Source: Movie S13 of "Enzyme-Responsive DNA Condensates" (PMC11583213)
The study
The authors build cell-free, porous, spherical condensates from four-armed DNA nanostars carrying single-stranded anchor strands. Fluorescent nucleic-acid strands bind the anchors and serve as enzyme substrates. The authors film what happens when enzymes are added.

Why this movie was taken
It tests one enzyme on a condensate prepared with two concentric regions. The core holds a 25 nt uracil-containing DNA strand (Atto 488, cyan), a substrate for the enzyme UDG. The outer shell holds a 40 nt RNA strand (Atto 647, magenta). Excess stopper strand was added beforehand to capture unbound strands. Here only RNase H, which cuts RNA paired with DNA, is added (25 U/mL in the paper's figure, 30 °C). Epifluorescence and bright field; the panels, left to right, appear to be bright field, cyan, magenta, cyan-magenta merge, and merge over bright field. The printed clock runs from 0 to 120 min, about 1 min per frame. Scale bar 10 µm.

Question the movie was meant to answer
Does either fluorescent signal, or the condensate itself, change after RNase H is added, and if so where and when?

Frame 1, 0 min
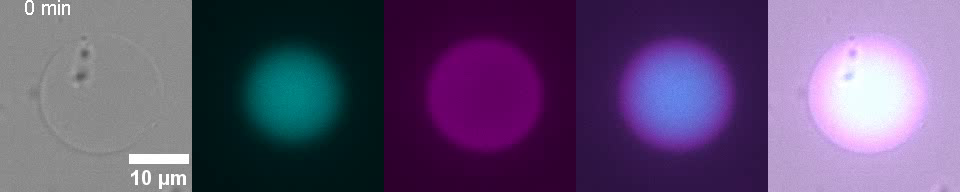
The condensate is a cell-free network of DNA nanostars, four-armed junctions joined at their ends into a porous sphere. Its single-stranded DNA anchors hold fluorescent strands by base pairing, so each signal reports where a strand sits, not the scaffold itself. The uracil-containing DNA is concentrated in the core, about 14 µm across at half its brightness, and the RNA signal reaches out to about 19 µm, inside a bright-field outline of roughly 20 µm. The RNA is brightest toward the rim, about a tenth above the centre, as expected for a shell. The RNA signal that covers the centre probably comes in large part from the shell above and below the core, because epifluorescence collects out-of-focus light, so this view cannot show that the core is free of RNA. The even, round outline indicates an intact scaffold. The stopper, by capturing free strands, should keep the two regions from remixing.

RNase H cuts RNA only where it is paired with DNA, as it should be on the anchors. It must enter through the pores, and the labelled fragments must then unbind and diffuse out before the shell dims. The uracil strand and scaffold are DNA, so they should be spared, making the core an internal control. No cleavage is evident yet: both regions are in place, and this frame is the baseline.

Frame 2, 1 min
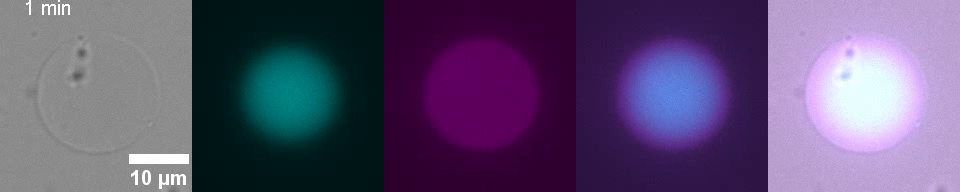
The RNA shell is already losing label, and the rim loses it fastest. Above background, the rim falls by about a quarter in this first minute and the signal over the centre by about an eighth, so the bright rim of the first frame disappears and the RNA reads as a flat disc. The uracil-DNA core holds steady. Loss of RNA alone is what RNase H should cause, because it cuts the RNA strand of RNA-DNA pairs, and short labelled pieces that no longer pair stably can leave through the pores. A rim that dims first fits an enzyme entering from the surface, although no sharp dark front can be seen and depth blur would soften one.

One step cannot establish cleavage by itself, but uniform Atto 647 bleaching or a weaker lamp would dim rim and centre by the same fraction, unless some other steady light lay over the centre. A continued rim-led fall with the core stable would favour the enzyme. The scaffold shows no response: the outline stays round and the same size, and the whole condensate has only drifted slightly.

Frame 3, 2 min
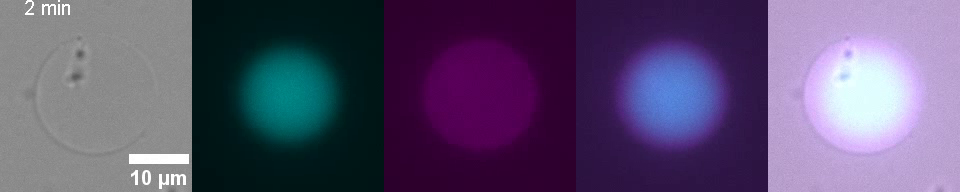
The RNA keeps losing label from the rim faster than from the centre, which strengthens the case that RNase H is cutting it on the anchors. The rim now holds about 60% of its starting Atto 647 signal and the centre nearly 80%, so the RNA is no longer rim-weighted but slightly brighter in the middle, while the uracil-DNA core keeps its brightness and width. The surroundings dim by only a few percent, which argues against weaker illumination. Uniform bleaching should not change the shape of the RNA signal, so it is an unlikely main cause, though it may contribute.

The outer limit of the RNA draws in only slightly and no sharp front forms. Enzyme therefore probably reaches RNA through much of the shell within minutes, with the outermost RNA cut first or for longest. A steady weak signal over the core, uncovered as the shell fades, could also produce part of this shape change, and blur limits the choice. Fragments that leave would be diluted in the surrounding solution, consistent with no bright halo forming. The outline keeps its size and shape, so the DNA scaffold shows no sign of damage.

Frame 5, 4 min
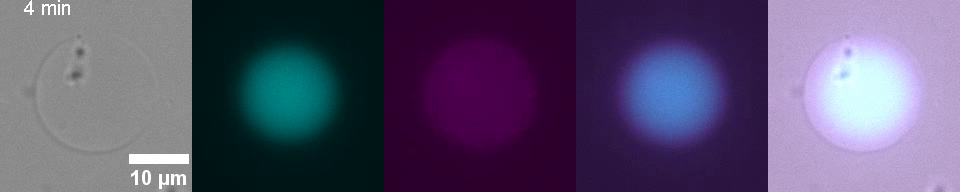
RNase H is probably still stripping labelled RNA from the anchors: the Atto 647 signal drops again in each of these two minutes, leaving about 40% of the starting signal in the rim and 60% over the centre. The second minute's drop is smaller than the first's. Slowing is expected as intact RNA-DNA pairs run out. The shell leads the loss and the RNA's half-brightness boundary has moved in by about 0.6 µm since the start, without a clear edge. That pattern fits cutting through much of the shell with the outside ahead, although a weak signal fixed over the core, uncovered as the shell fades, could add to it.

The uracil-DNA core holds its brightness, width and soft border. Its strands are therefore not visibly spreading outward to occupy anchors that RNA may be vacating, so they probably remain paired where they were loaded. The bright-field outline is unchanged, so the nanostar network persists as its shell cargo is lost.

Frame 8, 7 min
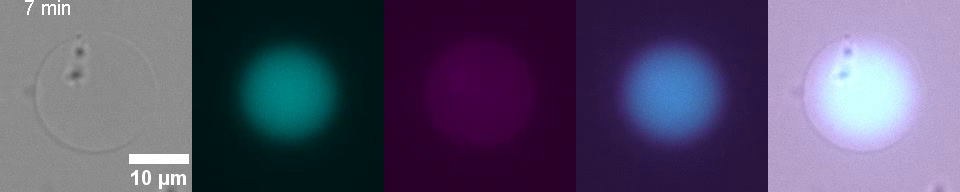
The RNA shell keeps losing label, but more slowly: over these three minutes the rim's Atto 647 signal falls from about 42% to 33% of its start and the centre's from about 61% to 51%. RNase H is probably running short of accessible RNA-DNA pairs, so fewer labelled fragments are released each minute. The remaining disc is still wider than the uracil-DNA core, so at least part of it is label held in the shell rather than spillover from the core's dye. It could be RNA not yet cut, or cut pieces long enough to stay paired with their anchors.

The remnant is now clearly centre-weighted. Its boundary, measured at half of its own central brightness and so not simply sinking toward background, has drawn in a little further. The outer shell is therefore emptying ahead of the signal over the core, which may mean that deeper RNA is cut later or that some of the central signal is not shell RNA at all. The uracil-DNA core and the bright-field outline are unchanged, so the loss remains selective for RNA and the nanostar network does not visibly shrink or swell as its shell empties.

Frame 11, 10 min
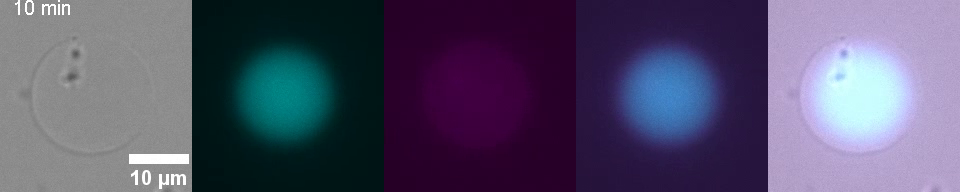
The shell's RNA loss continues at a much slower pace: over these three minutes the rim's Atto 647 signal slips from about 33% to 29% of its start, far less than in the first four. RNase H has probably already cut most of the RNA it can reach quickly on the anchors, so fewer labelled pieces are left to release. The remnant still extends past the uracil-DNA core, so some label is probably still held in the shell, on uncut RNA or on fragments that remain paired. The centre loses even less, which keeps the remnant centre-weighted. The signal is still falling, so this is a tail rather than a finished reaction, and some bleaching could contribute to it.

The uracil-DNA core keeps its brightness and width, with no spread into the depleted shell. Its strands therefore appear to stay paired to their anchors. The nanostar scaffold also keeps its size and round outline, drifting only slightly, so losing most of the shell's label has not visibly weakened the network.

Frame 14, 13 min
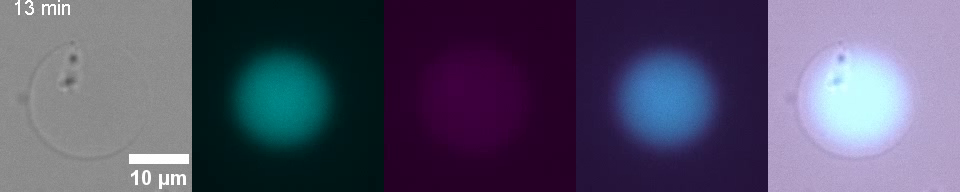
RNase H is still producing a slow loss from the shell. The Atto 647 signal in the rim sinks from about 29% to 25% of its start over these three minutes, a steady decline larger than the flicker between neighbouring frames. It may be a last trickle of labelled fragments leaving the anchors, with some bleaching of the dyes that remain. The residual disc stays wider than the uracil-DNA core, so a little label probably persists in the shell, although its edge is soft and low in contrast.

The uracil-DNA core keeps its brightness, width and soft border, so its strands appear to stay on their anchors beside a largely emptied shell. The nanostar scaffold drifts slightly but shows no clear swelling or shrinkage. One side of its outline becomes fainter, more likely from a small focus change than network damage, because the rest of the contour stays smooth and round.

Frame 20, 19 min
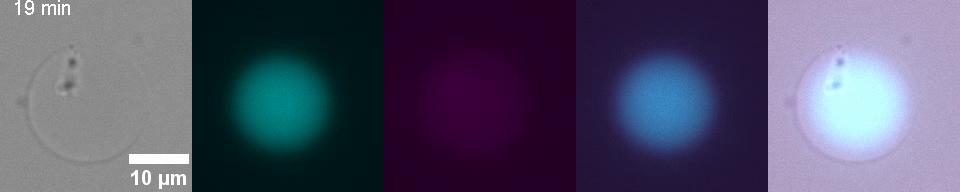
The shell is still being emptied slowly: RNase H has probably cut most of the RNA it can reach, and six more minutes take the rim's Atto 647 signal from about 25% to 20% of its start. This slow tail also bears on bleaching. If exposure is constant, simple bleaching should remove about the same fraction of the remaining dye each minute, yet the rim now loses only about 4% of what is left per minute, whereas it lost about a quarter in the first minute. Bleaching of a uniform dye population can therefore explain only a small part of the early loss, which favours cutting and release. The label that persists may sit on protected RNA or on cut pieces still paired to their anchors.

The uracil-DNA core keeps its brightness, width and soft border, so its strands show no sign of moving into the emptied shell. The scaffold drifts slightly without changing size. Part of its outline remains faint, but the visible contour is smooth, giving no sign of erosion.

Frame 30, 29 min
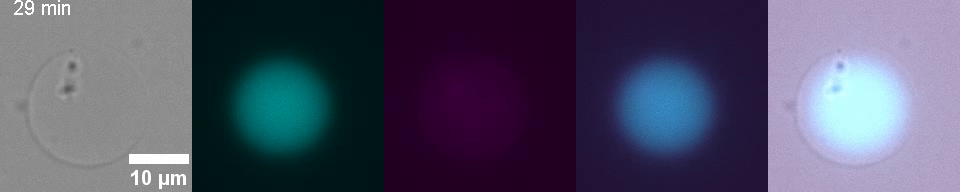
The shell's RNA loss has almost stalled: ten more minutes with RNase H lower the rim's Atto 647 signal above background only marginally, so most of the RNA the enzyme can cut and release has probably already gone. A faint disc, wider than the core, remains. The small decline could be a last trickle of fragments leaving their anchors or slow bleaching, and at this contrast the two cannot be separated. The surroundings in this channel also darken over these minutes, so part of the apparent fading is not loss from the condensate.

The uracil-DNA core keeps its brightness and width. The steady brightness is stronger evidence of retention than the lack of spread cited in earlier notes, because leftover stopper could capture a freed strand before it rebinds in the shell, and such loss would dim the core. At 30 °C these strands therefore appear to stay paired, with no visible DNA cutting by RNase H or a contaminating nuclease. The scaffold drifts slightly but keeps its size and smooth outline, as expected if its DNA junctions are untouched.

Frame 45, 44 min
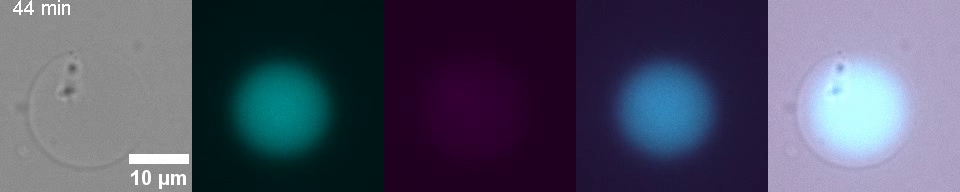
The RNA remnant is still fading slowly. Over these fifteen minutes with RNase H, the Atto 647 signal above background falls by about a fifth in the rim and an eighth over the centre, leaving a fainter, more centre-weighted glow still slightly wider than the uracil-DNA core. The enzyme may be finishing RNA that is hard to reach, cut pieces may be unbinding slowly from their anchors, or the remaining dye may be bleaching. The faster fall in the rim points to shell label still leaving, because bleaching alone should take the same fraction everywhere, unless part of the central signal has another source. RNase H losing activity at 30 °C could also have slowed the reaction, and this movie cannot rule that out, although most of the shell's label had gone within minutes.

The uracil-DNA core keeps its brightness, width and soft border, so its strands appear to stay on their anchors. The scaffold keeps its size and smooth visible contour, drifting only slightly. The emptied shell thus shows no delayed collapse or swelling, consistent with DNA junctions, rather than the RNA, holding the network together.

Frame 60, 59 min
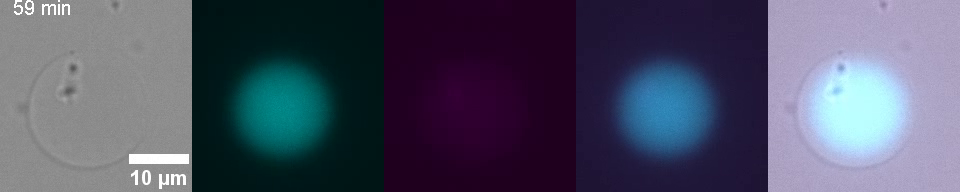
The slow RNA tail continues: in fifteen more minutes with RNase H the Atto 647 remnant loses about another fifth of its rim signal and an eighth of its central signal. It remains only slightly wider than the uracil-DNA core. Such a tail fits slow release of label from poorly accessible RNA or from cut pieces that stay paired for a while, with bleaching as a possible addition. The remnant is uneven, with a small brighter spot at the dark inclusions that stands clearly above the noise. It could be label or other fluorescent material stuck to the inclusions, or light that they scatter.

The uracil-DNA core keeps its brightness and width, so an hour with the enzyme has neither visibly released its strands nor let them spread into the depleted shell. The scaffold's visible contour keeps its size and smoothness, so the nanostar network shows no delayed damage.

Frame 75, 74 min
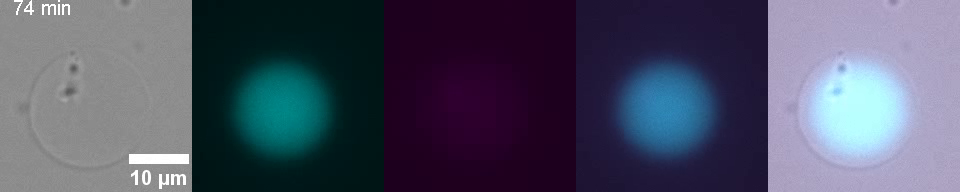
The RNA remnant keeps thinning slowly: in these fifteen minutes the rim loses roughly an eighth of its remaining Atto 647 signal and the centre about a twentieth. The remnant is now close to the width of the uracil-DNA core, so little label can still be placed in the outer shell. What remains over the core could be RNA lying deeper than the shell, or partly spillover from the core's dye. Spillover alone would not fade while the core stays bright.

The brighter spot at the dark inclusions recurs in the same place, and its excess over the surrounding signal has hardly changed since the earliest minutes, while the RNA around it has mostly gone. That material therefore holds a signal RNase H does not remove, such as trapped label, its own fluorescence or scattered light. It explains only part of the remnant, which also spreads across the rest of the core.

The uracil-DNA core keeps its brightness, width and soft border, so its strands still appear held on their anchors. The side of the scaffold's outline that had faded is faintly visible again, smooth and in its expected place, which supports a focus change rather than erosion of the nanostar network.

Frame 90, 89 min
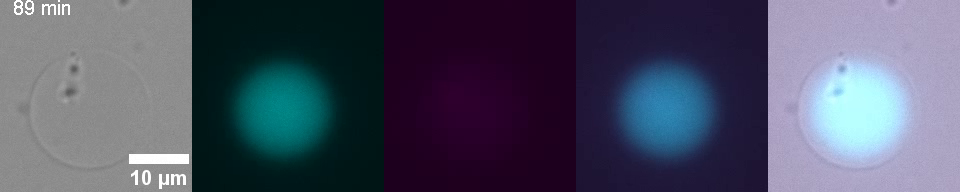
The condensate changes little. In fifteen more minutes with RNase H the faint RNA remnant loses a little under a tenth of its signal above background, and the uracil-DNA core keeps its brightness to within about 1%, with the same width and soft border. The enzyme's visible effect therefore remains confined to the RNA and is strongest in the first minutes. The core's strands have outlasted the main loss by more than an hour, which suggests that neither slow unbinding nor off-target DNA cutting is significant at 30 °C.

The Atto 647 remnant is still stronger at the dark inclusions. This fits a signal bound to or scattered by that material, although depth blur prevents placing it exactly. The slow fading sets an upper limit on bleaching of the remaining dye, well under 1% per minute, far too slow to explain the early loss if exposure was constant. It cannot show whether the RNase H is still active, since little cleavable RNA may be left to test it. The nanostar scaffold keeps its size and smooth, round outline, with no delayed response to losing its shell cargo.

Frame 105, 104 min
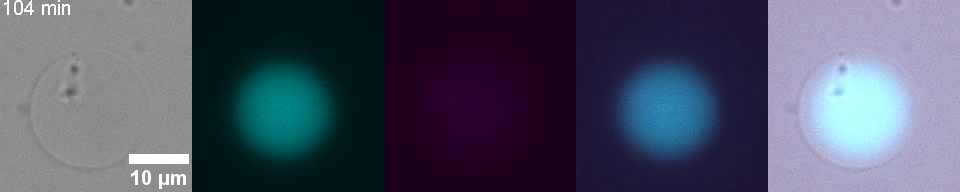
The condensate is close to rest: over these fifteen minutes with RNase H the Atto 647 remnant barely changes, and neither do the core cargo and the scaffold. The remnant is still slightly stronger toward the dark inclusions. Label that was merely free in the pores should have diffused out long before now, so the remnant is probably bound or trapped, or is partly light from another source, although what holds it cannot be seen here.

The uracil-DNA core keeps its brightness, width and soft border beside the depleted shell. The two cargoes therefore behave independently: removing most of the RNA label has not loosened the neighbouring DNA strands, as expected if each strand is held by its own anchor. The core shows that these anchors and the network survive, but it carries a different dye, so only an enzyme-free condensate filmed in the same way would fully rule out Atto 647 bleaching in the early loss. The nanostar scaffold drifts slightly and keeps its size and round, smooth contour.

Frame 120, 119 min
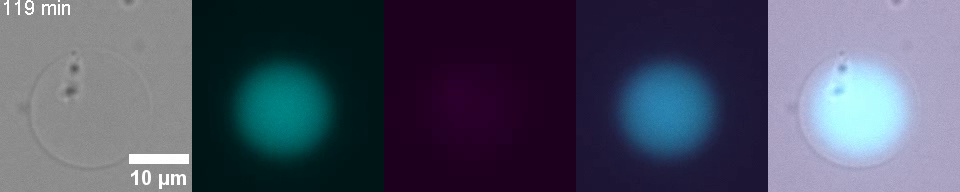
The condensate nears the end of the movie almost unchanged: over these fifteen minutes with RNase H the faint Atto 647 remnant loses roughly another tenth of its signal, and neither the core cargo nor the scaffold changes. The remnant is now about as wide as the uracil-DNA core, so the outer shell is nearly empty of label. What is left may be bound or trapped label that is lost very slowly, with some spillover or scattered light.

Across the two hours, the visible response is confined to the RNA and mostly to the first several minutes: the rim lost two thirds of its label by 7 min and about nine tenths by now. The loss is best explained by RNase H entering the pores, cutting RNA on its anchors and letting short labelled pieces diffuse away. The movie shows only the loss of label, so cutting itself is inferred.

The uracil-DNA core keeps its brightness, width and soft border, so its strands stay held beside a largely emptied shell. The nanostar network also keeps its size and smooth, round outline, as expected if DNA alone holds it together. One region's cargo can thus be removed without visibly disturbing the other. This movie does not test whether the core's strands would still respond to UDG.

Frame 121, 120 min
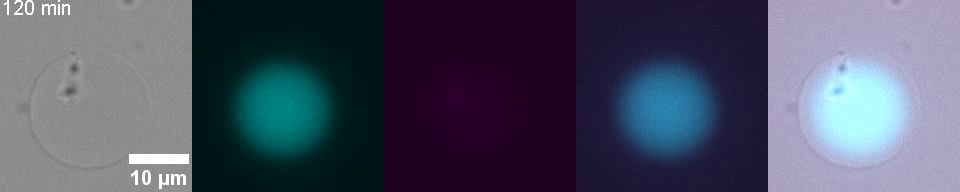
The condensate does not visibly change in this last minute. The uracil-DNA core keeps its brightness, width and soft border and moves only with the slight drift of the whole condensate, so its strands still appear to be held on their anchors. The faint Atto 647 remnant neither fades nor spreads beyond flicker, as expected because its slow tail moves too little in one minute to be seen. The nanostar scaffold keeps its size and smooth, round outline.

One minute adds little by itself, but it leaves the reading intact: a fast, RNA-selective loss led by the rim, probably from cutting on the anchors, followed by a long slow tail with the DNA core and network undisturbed.

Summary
The DNA nanostars form a porous network whose anchors hold two cargoes by base pairing: uracil-DNA in a core about 14 µm across and RNA extending to the outer shell. RNase H probably enters through the pores and cuts anchor-paired RNA, and the short labelled pieces then unbind and diffuse away. Cutting itself is inferred, because the movie shows only label loss.

At 0 min the RNA was brightest toward the rim. In the first minute the rim lost about a quarter of its signal and the centre an eighth, which flattened the disc, and from 2 min the RNA was brighter in the middle. The rim held about a third of its signal at 7 min, a quarter at 13, a fifth at 19 and under a tenth at 120. The late loss was a slow tail, nearly flat at times, from residual release, bleaching or both. The uracil-DNA core kept its brightness to within a few percent and its width throughout. The scaffold drifted but stayed about 20 µm across, smooth and round, so it outlasted the loss of its shell cargo.

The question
Yes for the RNA, and no visible change for the uracil-DNA or the condensate. The RNA signal falls from the first minute, faster in the rim than over the centre, mostly between 0 and 7 min, then fades slowly to 120 min. The core signal and bright-field outline match at 0 and 120 min apart from drift.

The movie answers where and when the signals change clearly. On cause, it favours RNase H over bleaching: uniform bleaching should neither change the shape of the RNA signal nor slow from a quarter per minute to well under 1%. The paper's companion films agree. With UDG alone, imaged in sections, the RNA shell stays bright for four hours. In a two-enzyme condensate filmed each minute, Atto 647 falls only about 1% in the first five minutes. Exposures may differ, so an enzyme-free condensate filmed in the same way is still missing. The surroundings in the RNA channel also darken by over a third in two hours, but by only a few percent in the first two minutes, when the condensate lost most per minute.

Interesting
1. The rim empties before the centre, with no sharp front. Enzyme may enter from the surface almost as fast as it cuts. In a companion film of an RNA-loaded condensate at 50 U/mL RNase H, the bright zone shrank from about 11 to 7 µm in three minutes, a clearer inward wave. Moderate confidence in the rim's lead. Lower confidence that it is a front, because a steady signal over the core would give a similar shape. Test: fast confocal imaging with labelled RNase H, across condensate sizes and enzyme doses.

2. The remnant narrows from the full RNA disc to nearly the width of the core. It may be RNA lying deeper than the shell, or spillover from the core dye. Spillover alone would not keep fading beside a stable core. A small bright spot at the dark inclusions is constant from the start and does not respond to the enzyme. Moderate confidence in the narrowing, low in its source. Test: confocal sections, plus condensates lacking either RNA or Atto 488.

3. The core's border looks softer than the RNA's initial edge, yet does not visibly broaden in two hours. Loading may have left a graded boundary that pairing then froze. High confidence in its stability, low in the gradient, because projecting a sphere also softens edges. Test: confocal radial profiles and photobleaching recovery at the boundary.

